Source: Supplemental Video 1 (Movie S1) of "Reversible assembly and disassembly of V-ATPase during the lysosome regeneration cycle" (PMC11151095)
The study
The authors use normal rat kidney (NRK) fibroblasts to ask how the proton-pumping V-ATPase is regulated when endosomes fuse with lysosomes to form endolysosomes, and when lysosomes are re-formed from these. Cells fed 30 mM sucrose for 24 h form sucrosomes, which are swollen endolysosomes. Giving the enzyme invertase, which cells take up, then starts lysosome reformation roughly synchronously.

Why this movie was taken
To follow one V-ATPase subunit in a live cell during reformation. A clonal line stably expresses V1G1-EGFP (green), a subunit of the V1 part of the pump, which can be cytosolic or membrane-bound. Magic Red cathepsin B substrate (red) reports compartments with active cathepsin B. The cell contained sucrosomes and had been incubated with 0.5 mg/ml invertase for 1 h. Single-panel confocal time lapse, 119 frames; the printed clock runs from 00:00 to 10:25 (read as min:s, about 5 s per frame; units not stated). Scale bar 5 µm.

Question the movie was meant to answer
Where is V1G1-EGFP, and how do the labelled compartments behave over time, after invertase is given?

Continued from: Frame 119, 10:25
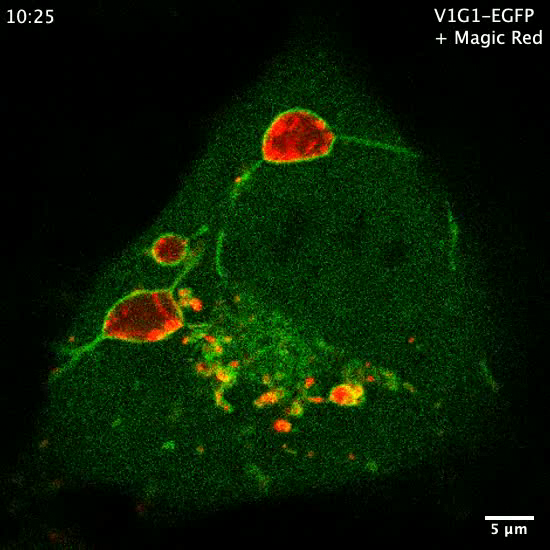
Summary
The V-ATPase pumps only when cytosolic V1 docks on membrane-embedded Vo, helping to acidify endolysosomes for cathepsins. After invertase digests sucrose, swollen endolysosomes should lose water, freeing membrane for tubules. At 00:00 the sucrosomes already carry V1G1 rims around Magic Red-filled lumens, with V1G1 tubules; smaller organelles vary in both labels. Until about 03:40 most new tubules grow and vanish within seconds to a minute, but some last: the upper sucrosome's long tubule stays until about 02:30 and then probably survives as a thread, and the outer sucrosome's inner tubule stays until about 02:45. From 04:25 longer ones persist: a far-side tubule, first seen at 04:46, exceeds 20 µm by 06:11 and stays out, with repeated runs and recoils, until gaps appear at 10:14. Speeds of 0.4–0.5 µm/s suggest microtubule motors, probably kinesins. Smaller organelles also tubulate, cluster and regroup. The large sucrosomes become angular, their sections fall by about 5–10%, and rim V1G1 above the cytosol declines by a quarter to a third, yet stays clearly visible. No scission, fusion or new lysosome was proven; the best candidate for scission is a V1G1 punctum left where a tubule tip had been at 01:40–01:46.

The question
The movie answers partly. It clearly places V1G1 on sucrosome membranes, on their tubules and on many small Magic Red-positive organelles, with a diffuse cytosolic pool (00:00, 06:11, 10:25). It also clearly shows repeated tubulation, with little visible Magic Red in most tubules (01:14, 03:05, 06:11). Some Magic Red puncta have little V1G1 (00:00), but none was traced from a sucrosome; storage lysosomes in these cells are cathepsin-inactive (PMC5026700), so such puncta would have to hold product made earlier. Gaps at 06:11 and 07:14 later filled in, so those at 10:25 do not prove scission. Without labelled Vo, pH measurement or an untreated cell, pump assembly, activity and the invertase effect remain inferred.

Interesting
1. Rim V1G1 falls steadily on all three sucrosomes while the cytosol and the perinuclear cluster of small organelles hold steady (00:00–10:25). V1 may be leaving as reformation proceeds. In the study's photobleaching movie (Movie S4), V1G1 partly returns to a bleached sucrosome within minutes while the Vo subunit Voa3 does not, so V1 can exchange with the cytosol. Confidence is low to moderate: membrane moving into tubules, bleaching and focus could contribute, and this is one cell. Labelled V1 and Vo imaged together, with and without invertase, would separate release from membrane loss.

2. The upper sucrosome's V1G1-rich stump holds little Magic Red even when thickened (02:33–03:37). Membrane may be separated from content before scission, or the stump may be folded membrane with little lumen. Confidence is low: some Magic Red enters the neck later, and tubules were Magic Red-positive in earlier work with the same treatment (PMC5026700). A pH-insensitive dextran imaged with labelled Vo would test this.

3. Tubules repeatedly leave the same corners, run around the nucleus and fall back (01:40–01:56, 04:46–10:04). Motors may reuse particular tracks, with scission limiting product release. Earlier work also saw tubules often retract and only some break off (PMC5026700). Confidence is moderate for tracks, low for scission. Labelled microtubules, kinesin depletion and fast volumetric imaging would test both.

4. A dense Magic Red band, about 3 µm long, crosses the outer sucrosome from 00:00 to 10:25 with no V1G1 of its own. Long-lived condensed content is likelier than a fold of limiting membrane. Confidence is moderate; correlative electron microscopy would distinguish them.

